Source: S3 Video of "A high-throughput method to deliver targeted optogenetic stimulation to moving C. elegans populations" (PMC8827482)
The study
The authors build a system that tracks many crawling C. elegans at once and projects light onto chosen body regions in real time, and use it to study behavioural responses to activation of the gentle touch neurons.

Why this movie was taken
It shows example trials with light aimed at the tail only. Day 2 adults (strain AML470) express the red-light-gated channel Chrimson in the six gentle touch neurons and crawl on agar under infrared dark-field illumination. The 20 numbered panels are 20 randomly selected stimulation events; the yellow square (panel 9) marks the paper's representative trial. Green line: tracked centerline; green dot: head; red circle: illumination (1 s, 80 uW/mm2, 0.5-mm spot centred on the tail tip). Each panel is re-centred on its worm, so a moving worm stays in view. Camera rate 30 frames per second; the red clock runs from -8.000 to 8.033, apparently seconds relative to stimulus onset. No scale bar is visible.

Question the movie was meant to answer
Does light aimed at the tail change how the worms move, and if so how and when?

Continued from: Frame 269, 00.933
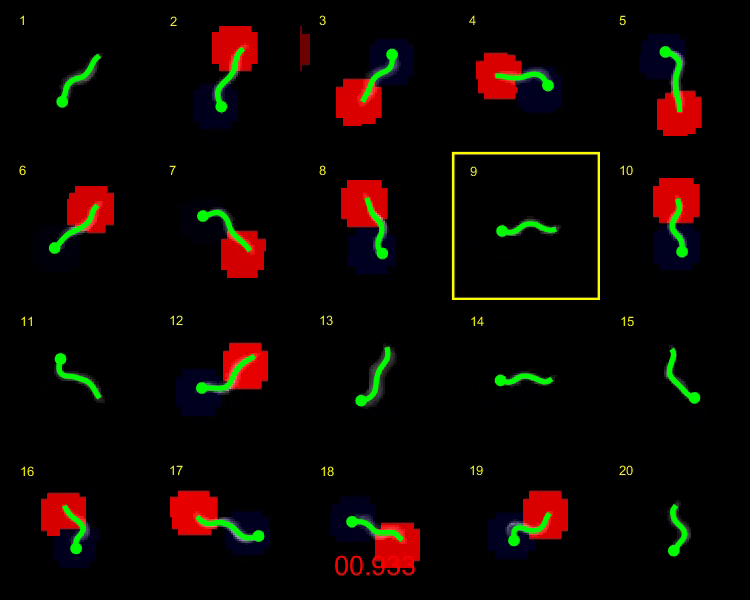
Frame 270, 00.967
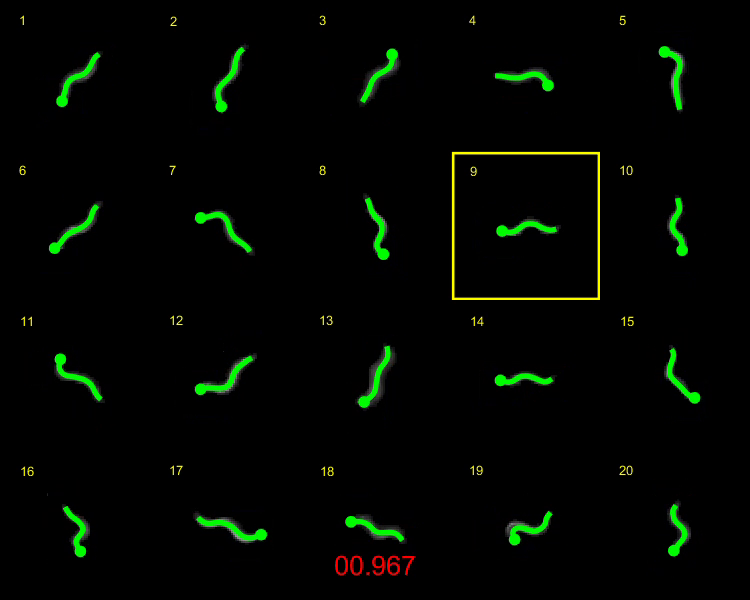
The drive onto PLM has now ended in every worm: the remaining 13 tails go dark together, and the seven that lost their light earlier stay dark. This settles the earlier doubt in favour of a slightly staggered end to the pulse, not a dropout. The exposures differ by less than a tenth of a second, probably too little to matter for behaviour. Chrimson should be closing across the group, so any further forward drive from the stimulus would have to persist in PLM's targets, such as PVC.

The motor rhythm shows no interruption at light-off. Worm 16's head extends a little farther out of its bend and worm 17's shifts slightly, both small steps within baseline. Worm 9 keeps its forward-crawling wave. Worm 19's centerline still misses part of its curved front end.

The pulse has thus passed without a reversal in any worm and without a shared speed-up: averaged over the light, about as many worms gained wave speed as lost it. The individual changes came late in it, with worm 11 restarting, worm 5 beginning to quicken and worm 13 stalling. Wave travel over the next seconds must show whether the changes last.

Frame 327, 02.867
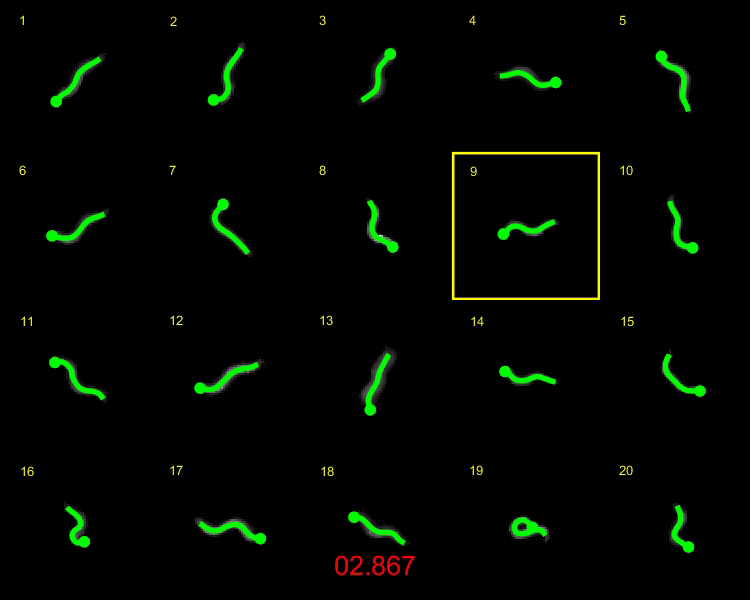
Several motor circuits run faster forward waves in the 2 s after the light, though not all. Worm 5 changes most: bends now sweep its whole body at about 0.4 body lengths per second, three times its pre-light pace, with the head swinging quickly from side to side. Worm 6, nearly still at onset, crawls at about 0.16; worm 11 keeps the forward waves it restarted during the pulse; and worms 3 and 4 also quicken. Lingering PVC activity could strengthen forward drive in such slow crawlers, but worm 3 was still recovering from its turn and worm 4 had resumed waves before the light.

Worm 13 goes the other way, its waves almost stopping for about a second. Worm 12 covers about one cycle, as in baseline. Worm 9 moves about 0.6 of a cycle, briefly a little faster than before and then slower, so the representative trial shows little if any lasting acceleration.

Worm 19's head turns in until its front half closes into a ring. This resembles worm 3's unstimulated turn and began as a pre-onset head swing, so PLM need not have caused it; the centerline misses parts of the coil until about 2.4 s. Worms 7 and 16 hook their heads. No headward wave appears.

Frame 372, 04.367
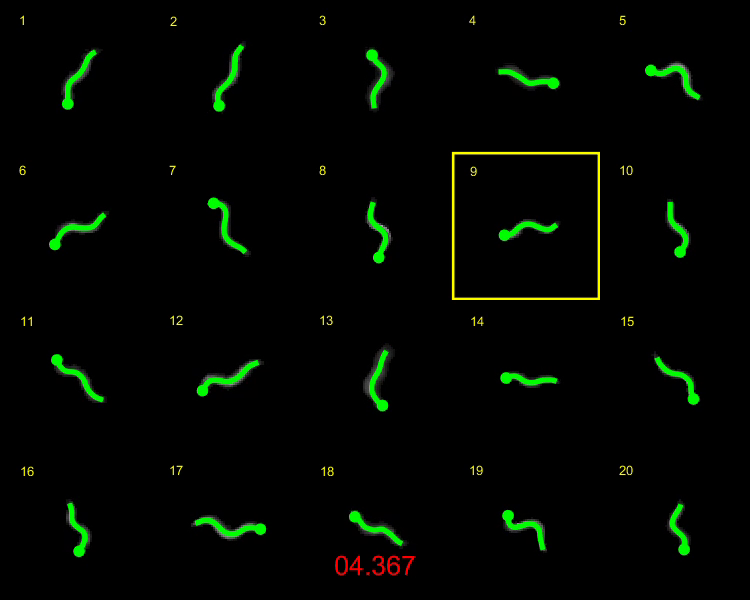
Two worms now send bends toward the head, the first reversals since onset and 2 to 3 s after light-off. In worm 16 the head hook runs off the head from about 3.1 s while the mid-body bend shifts forward and a new bend enters at the tail, a clear reversal, probably with AVA and the A-type motor neurons taking over. Worm 19's ring holds until about 3.4 s, then opens with the deep bend in the rear half, as in the forward part of worm 3's exit; after that its head hook shrinks and the deep bend moves back toward mid-body, suggesting brief backing. So late after the pulse, and with worm 19 just leaving a turn, PLM activation is an unlikely cause.

The rest keep passing bends tailward. Worm 5 stays fast, nearly a full cycle in 1.5 s, and worm 3 covers about 0.7. Worms 6 and 17 advance about half a cycle and worm 18 nearer a full one, whereas worm 9 covers only about a quarter, no faster than its baseline. Worms 12 and 13 are slower than before the light, worm 13 mainly deepening one bend behind its head. Worm 7 hands its head bend rearward. Any extra forward drive through PVC has probably faded by now in most worms, although ordinary fluctuation could explain these differences too.

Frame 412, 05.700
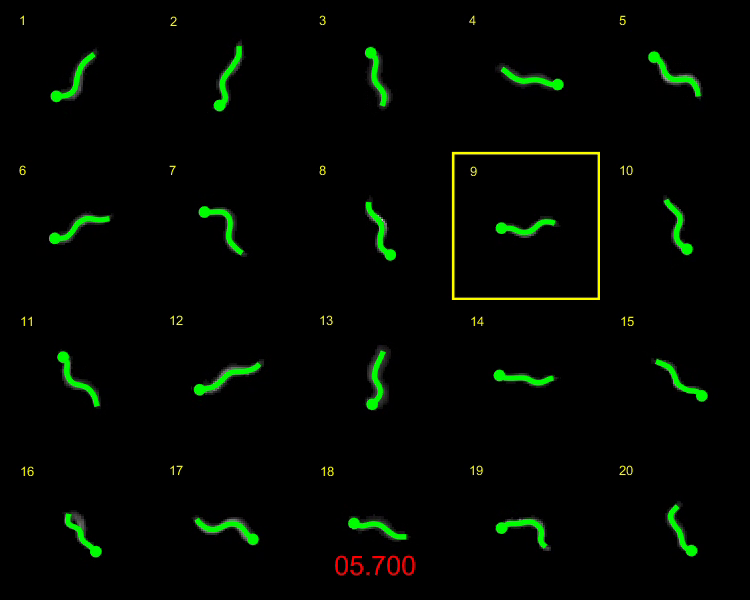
Worm 16 keeps reversing more than 4 s after light-off: its bends pass steadily from tail to head while its tail end curls ever more tightly, the pale body bulging well outside the centerline from about 5.3 s. If the head is marked correctly, the backward circuit is in command there. So long after PLM should have repolarised, the reversal is probably spontaneous.

Most other circuits still run a forward rhythm. In worm 9, the crest behind the head moves into the rear half and an opposite bend replaces it: about half a cycle in 1.3 s, faster than the quarter-cycle just before and close to its last pre-light pace. A PLM-evoked effect that long after the pulse is unlikely, so this probably shows how much unstimulated pace can vary. Worm 5's burst is fading, its waves slowing to about half their peak speed.

Worm 12 also covers about half a cycle and worm 13 about a third. Worm 13's head swings to the opposite side as its earlier bend passes back, so its slowing was not a stop, though both remain below their fast baseline.

Worm 19's head straightens, but its deep bend stays near mid-body and is not passed tailward, so it is close to stationary rather than crawling on out of the turn. Worm 7's neck bend moves back into a broad L, as in steering.

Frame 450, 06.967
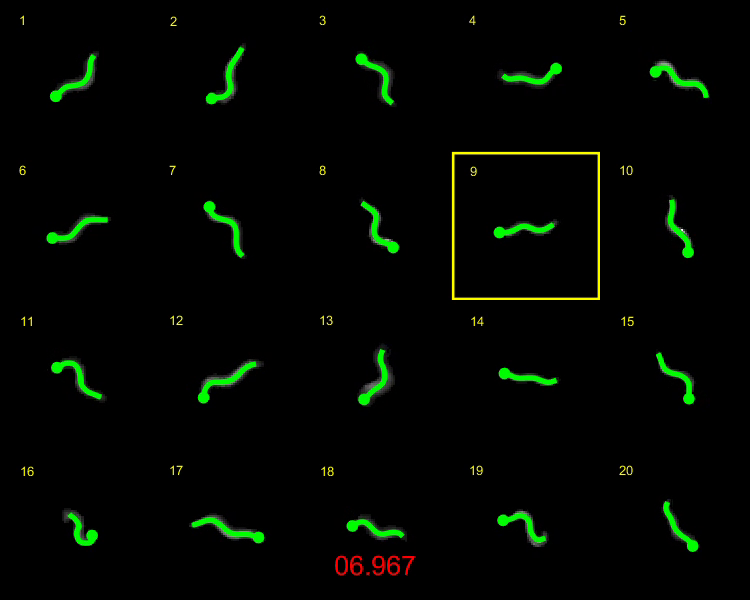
Most motor circuits continue to send bends tailward 6 to 7 s after light onset, so the forward gait persists long after PLM should have repolarised, but two worms are backing or turning.

Worm 19 is reversing: its deep bend moves from mid-body toward the head while an opposite bend forms at the tail and deepens into a hook. Bends entering at the tail and moving headward point to the backward circuit, probably AVA and the A-type motor neurons. Worm 16, after its reversal, is seen with its labelled rear half as a closed loop by 6.33, and from about 6.7 the labelled head end hooks sharply as the loop opens. A reversal running into a deep turn is a common sequence in other work, but the trace jumps here and which end is the head is uncertain.

Worm 9 again covers about half a cycle in 1.3 s as its mid-body bend moves rearward and an opposite one forms in front. It is not slowing from a light-triggered burst. Worms 12 and 17 travel about as far, while worms 6 and 14 change little, and worm 5 has slowed to below its pre-light pace. Worm 18 is faster: its head swings to one side and back by 6.97, and the bend it makes passes rearward. Worm 7's L opens into an S, which fits a forward exit from its turn.

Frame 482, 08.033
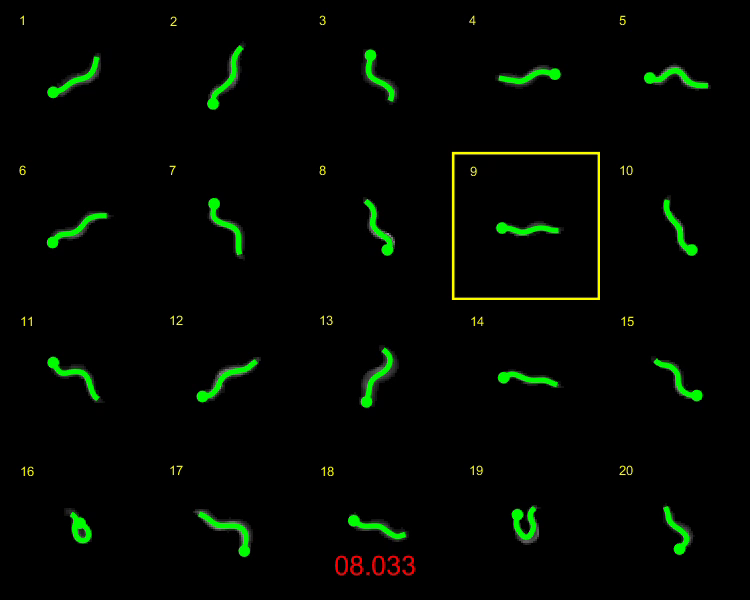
Most motor circuits end the movie still sending bends tailward, 7 s after light-off. Worm 9 covers about half a cycle, and the crests of worms 5 and 11 move from behind the head toward mid-body. Worms 17 and 20 bend their heads sharply, probably by neck-muscle steering.

Worm 19 keeps reversing, now faster: its front bend disappears off the head while its tail hook deepens and moves to mid-body, folding it into a U by 7.87. This headward wave travel, about 0.4 body lengths per second, is as fast as the quickest forward waves seen earlier and makes the reversal clear, probably through AVA and the A-type motor neurons. So late after the pulse, it is probably spontaneous.

Worm 16 stays coiled, its labelled front half now traced as the ring and its other end free. That would fit a deep turn closing its earlier reversal, but given the earlier rear loop, which end is the head is uncertain.

Overall, tail illumination evoked no immediate reversal in any worm. Forward waves quickened in a minority, mostly slow or stalled crawlers and worm 5 above all, while others did not change or slowed. A modest PLM-driven acceleration remains possible; the re-centred panels hide displacement, so crawling speed itself is not seen.

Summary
In these worms, body-wall muscles drive crawling by passing bends along the body. From other work, AVB and PVC favour forward waves; AVA, AVD and AVE favour reversal (PMC3788333). PLM touch neurons, with cell bodies in the tail, drive forward sprints (PMC6054533), and Chrimson lets red light stand in for touch.

Before light (-8 to 0 s), most worms crawled forward at different paces; worms 4 and 6 were almost still, worm 11 stalled at about -2, and worm 19 crept backward until about -2, then moved forward. Worm 3 coiled by -6.6 s and left that turn forwards; worms 8, 16 and 19 were bending sharply near onset. Light reached all 20 tails at 0.000, covering close to the rear half of a typical worm, and ended between 0.90 and 0.97 s. No worm reversed. Worm 11 restarted during the pulse, worm 5 quickened from late in it to about three times its earlier wave speed, worm 6 began to move as the light ended, and worm 13 slowed almost to a stop. Worm 19 coiled by about 2.4 s, opened at 3.4 s, drifted, then reversed clearly from about 6 s into a U. Worm 16 reversed from about 3.1 s and ended coiled. The neural steps are inferred, since only posture was recorded.

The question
Partly answered. Tail light caused no immediate reversal: from 0.1 s to 2 s after onset, none of the 20 worms had net headward waves, whereas the same measurement finds them during the pulse in 9 of 20 worms lit on the head and 13 of 20 lit at both ends in the paper's companion movies. This fits PLM favouring forward movement. A speed-up is suggested but not shared. From 0.5 to 2 s, wave speed rose by more than 0.05 body lengths/s over the last 2 s before light in 8 of 20 worms and fell in 3, against 1 and 2 of 19 measurable worms in the zero-light trials. The shift across all 20 worms is small (median 0.04 body lengths/s) and not clear statistically (p about 0.1). The rises came mostly in slow crawlers and became evident around 0.4 to 1 s after onset. Some rises are confounded: worm 1 was already quickening at onset, worm 3 was recovering from a turn, and slow worms can speed up by chance. The representative worm 9 advanced about a quarter of a cycle during the light, close to its baseline of 0.4 to 0.6 cycle in about 2 s. Re-centring hides displacement, so true crawling speed still needs measuring.

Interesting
1. The clearest gains were in slow worms: worm 11 restarted after about 2 s of stalling, worm 6 began moving and worm 5 tripled its wave speed. Five of six worms slowest in the last second before light rose, against none of seven in the zero-light trials. PLM may act mainly by starting or restoring forward drive where it is weak. Low to moderate confidence: numbers are small, and slow worms also sometimes sped up without light. Test: compare speed changes by baseline speed over many trials, with sham light and worms lacking retinal, Chrimson's cofactor.

2. Worm 19 completed a coil begun as a head swing before the light, and opened it much as unstimulated worm 3 did. The turning programme may run on despite PLM input; turning is known to suppress touch-evoked reversals (PMC10617738), but its effect on PLM's forward drive is not shown here. The sequence is fairly clear, the interpretation uncertain. Test: trigger tail light at defined turn phases and measure turn completion and duration.

3. Worms 16 and 19 reversed 2 s or more after light-off, worm 16 from about 3.1 s and worm 19 clearly from about 6 s. Spontaneous reversal or a late rebound after PLM activation could explain this. High confidence in worm 19's late reversal, moderate in worm 16's because its trace and head label are unreliable, and low in any link to light. Test: compare late reversal rates with sham trials while imaging AVA calcium.

